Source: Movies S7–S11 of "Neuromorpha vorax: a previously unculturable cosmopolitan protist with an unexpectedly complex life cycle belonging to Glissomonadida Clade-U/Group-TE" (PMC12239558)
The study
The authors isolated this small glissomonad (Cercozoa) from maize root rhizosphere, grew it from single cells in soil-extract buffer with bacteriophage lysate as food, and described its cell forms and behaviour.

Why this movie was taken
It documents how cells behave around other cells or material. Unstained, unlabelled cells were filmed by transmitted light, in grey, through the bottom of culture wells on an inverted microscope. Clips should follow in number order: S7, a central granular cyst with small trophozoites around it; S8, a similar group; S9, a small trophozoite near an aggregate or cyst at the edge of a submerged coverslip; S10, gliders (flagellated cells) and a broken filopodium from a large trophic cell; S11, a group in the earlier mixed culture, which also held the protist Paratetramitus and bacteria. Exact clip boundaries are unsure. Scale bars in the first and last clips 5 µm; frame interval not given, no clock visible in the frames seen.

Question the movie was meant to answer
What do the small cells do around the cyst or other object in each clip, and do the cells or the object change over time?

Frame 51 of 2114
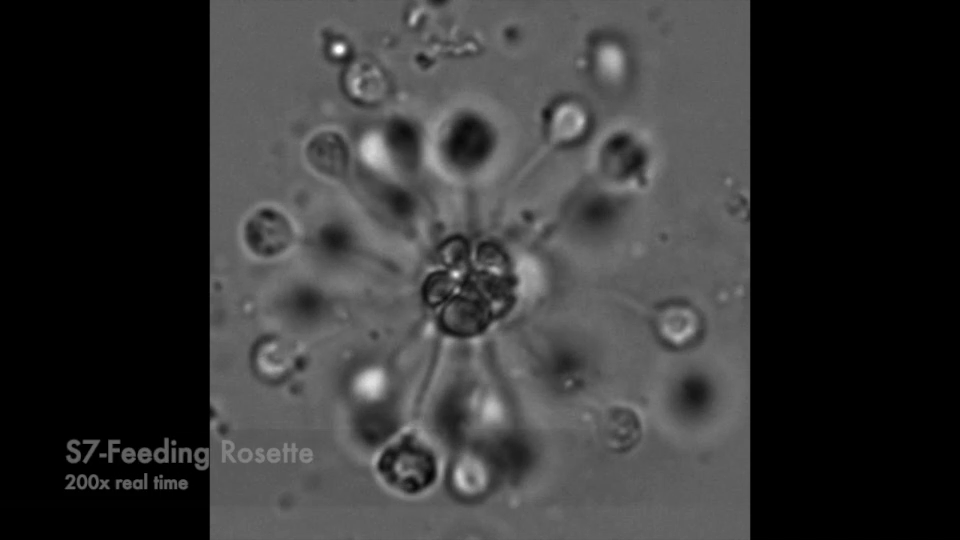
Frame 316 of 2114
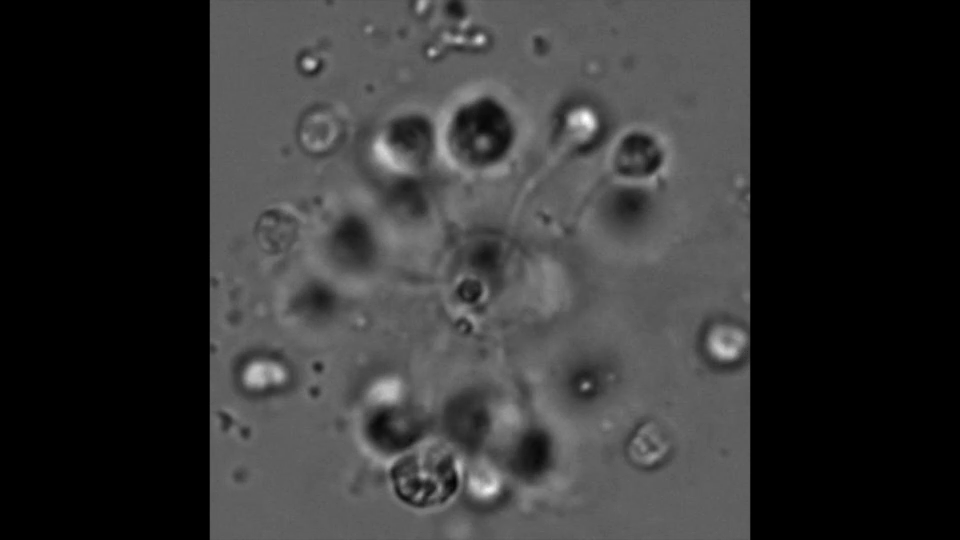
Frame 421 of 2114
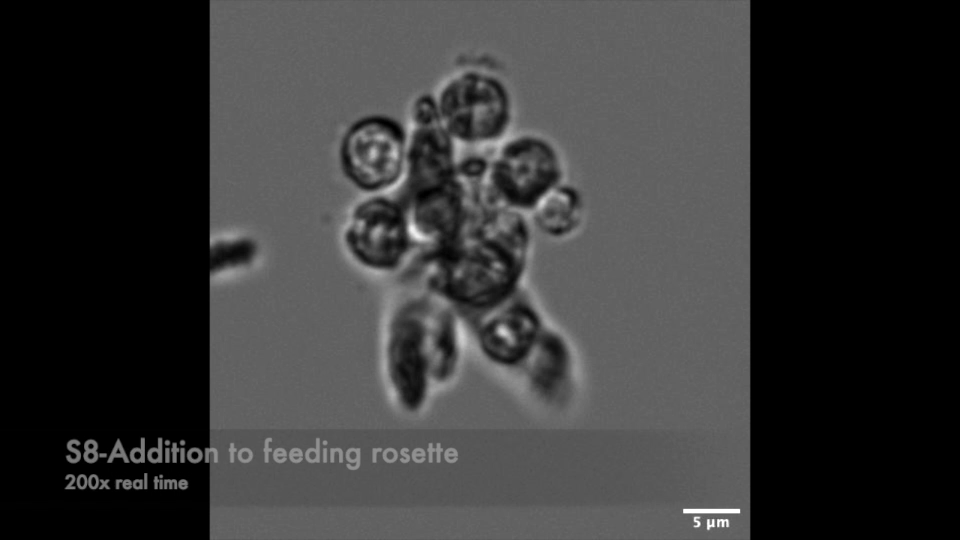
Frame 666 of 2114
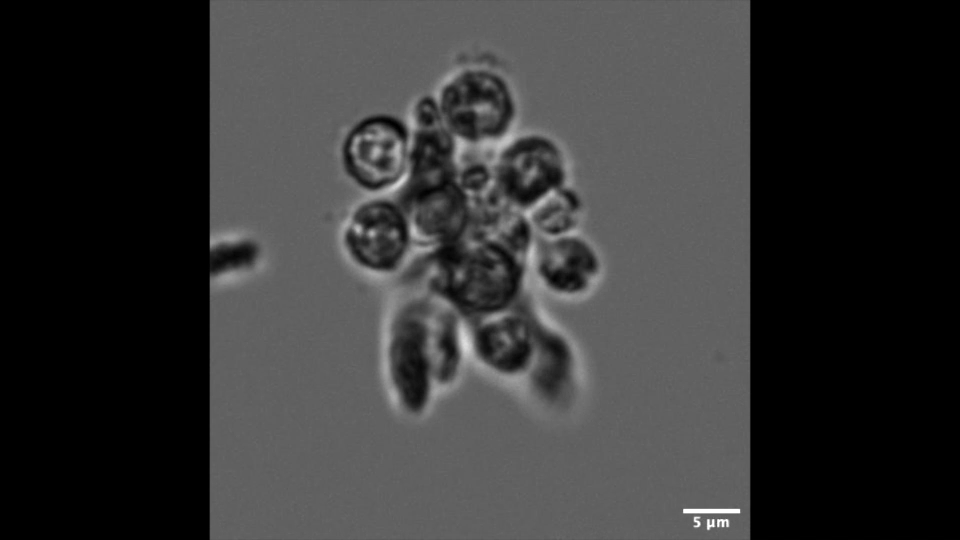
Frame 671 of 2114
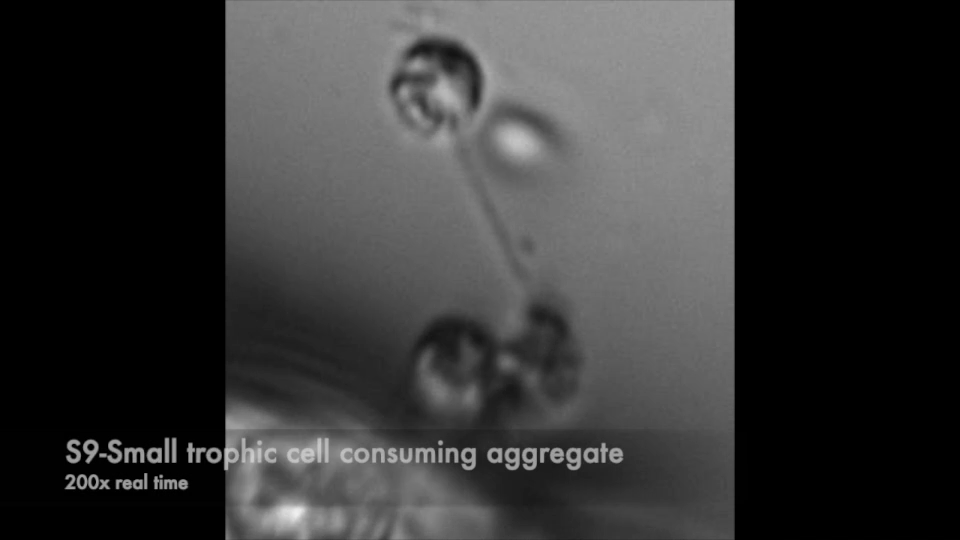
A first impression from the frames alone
A glider tours the rosette, rounds up, tethers first and then moves inward. One flagellated cell appears at several positions around the group, after which a rounded cell stands off the flank with a thin thread inward and curved filaments on its outer side (frame 483). By frame 543 it is against the group. This suggests a rapid switch from glider to trophozoite triggered at the rosette, and a tether that may haul the cell in. A second glider passes without joining, so a decision or physical contact may be needed. Identity is inferred across sampling gaps.

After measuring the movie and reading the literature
A swimmer joins the feast, then loses flagella
In the one joining event filmed clearly, a gliding soil protist circles a group of feeding cells, rounds up beside it, creeps in by about 3 to 4 micrometres, and keeps its two long flagella for minutes before they disappear.

The main limits come first. This is one joining cell (1 of 1 in S8). A hauling tether was not shown, a second glider's choice was not shown, and what triggers the change was not tested.

Neuromorpha vorax lives partly as a glider with two flagella and partly as a round cell feeding through thin filopodia. In S8 one flagellated cell appears at the top, left, bottom and right of a feeding group, and a rounded cell stands on the right flank from frame 461. That these are one cell is inferred across gaps of about 32 s, a clock that rests on the stated rate and a sister file.

The threads the first reader saw are real but of different kinds. One points inward at 461-485. The outer ones, a still lower loop of 10-11 µm and a moving upper filament, fit the flagella the authors describe. The upper one is gone by 525, while the loop is still there; the loop then dwindles and is absent from 545 to the end, with a blank control at zero. I tested focus on untouched neighbours: it is steady from 521 to 545, so global blur does not explain the loss of the loop. It does worsen from 489 to 517, so the earlier fading of the upper filament is not reliable. Local folding or tilt stays possible.

Meanwhile the cell's outer edge moves in by 2.8 µm by 509 and by 4.0 µm in all. So most of the move comes while the flagella are still out. The thread's far end is lost in halo and no line shortens against a fixed point. In S2 a crawler with a thread leaves its particle.

Repeats are thin. In S10, one of two rounding gliders seems to reduce a long arc to a stub, but only by eye: my area measure failed its control and focus falls. S11 is too coarse. Neither of the other two files shows a joining cell in the frames viewed. Two gliders in S10 round up with no rosette in view, so rounding is not special to rosettes.

The authors already report the event: the S8 legend, the text and Fig 2 give glider, crawler, small trophozoite, and flagellar retraction by crawlers. Fig 2 also cites a Movie S12 that I could not find. What remains is order and timing in one cell. Naegleria usually internalizes flagella within milliseconds; minutes would differ, but this rests on one case.

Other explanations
1. A tether hauls the cell in (0.25). For: inward thread present before most of the movement. Against: anchor hidden; dark inner front travels parallel to the body with no anchored shortening line; in S2, 1 crawler with a thread to a particle stands off and leaves. Needs a resolved thread or actin label; cannot be run.
2. Outer filaments are filopodia (0.1). Against: two only, right length, present while the cell still shifts, lost on settling. Needs a flagellar label; cannot be run.
3. Lower filament left the focal plane or folded on to the body rather than shortened (0.3). Test run: focus on neighbours steady at 521-545, which argues against global defocus only.
4. Joining cell is another cell (0.08). One free cell per sampled frame at 433-461. Needs full-rate frames; not available here.
5. Rosette triggers conversion: plausible, untested. 2 gliders also round up in S10 with no rosette in view, beside a broken filopodium.
6. Second glider declines to join: unsupported, two single-frame sightings, one far away.

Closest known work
Nearest: PMC12239558, the source paper (opened): same event in words, movie and diagram, including flagellar retraction by crawlers. Left as new: only the timing and order in one cell. PMC11772885 (opened in part): reverting Naegleria usually folds flagella on to the body and internalizes them within milliseconds, occasionally retracts one over seconds, and cites progressive shortening in Chlamydomonas; here loss takes minutes. PMC11822879 and PMC9721047 (both opened in part): the cercozoan Orciraptor attaches to algae, often several cells to one large alga, forms lysopodia and extracts contents; the passages read do not describe flagellar loss on joining. PMC7895527 (search abstract only): choanoflagellates retract flagella under confinement; different trigger.

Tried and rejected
A check body tracking lost the merged cell; a check crashed; a check's filament detector read zero on filaments plainly visible because its noise region included the black border, so it was discarded, and its segmentation failed at 517 and 525. The same border inflated the SD in a check (47); a check corrected it (SD 0.55). A check's second drift control jumped by -20 to +25 px and was discarded. A check's S10 area measure failed its blank control, so S10 shortening is by eye only, and I withdraw the earlier wording that its 10-11 min span repeats S8. The second S10 glider was not measured. S11 is too coarse for flagella. S9 showed passing gliders, no rounding in the frames viewed. s0006 was viewed, no joining seen.

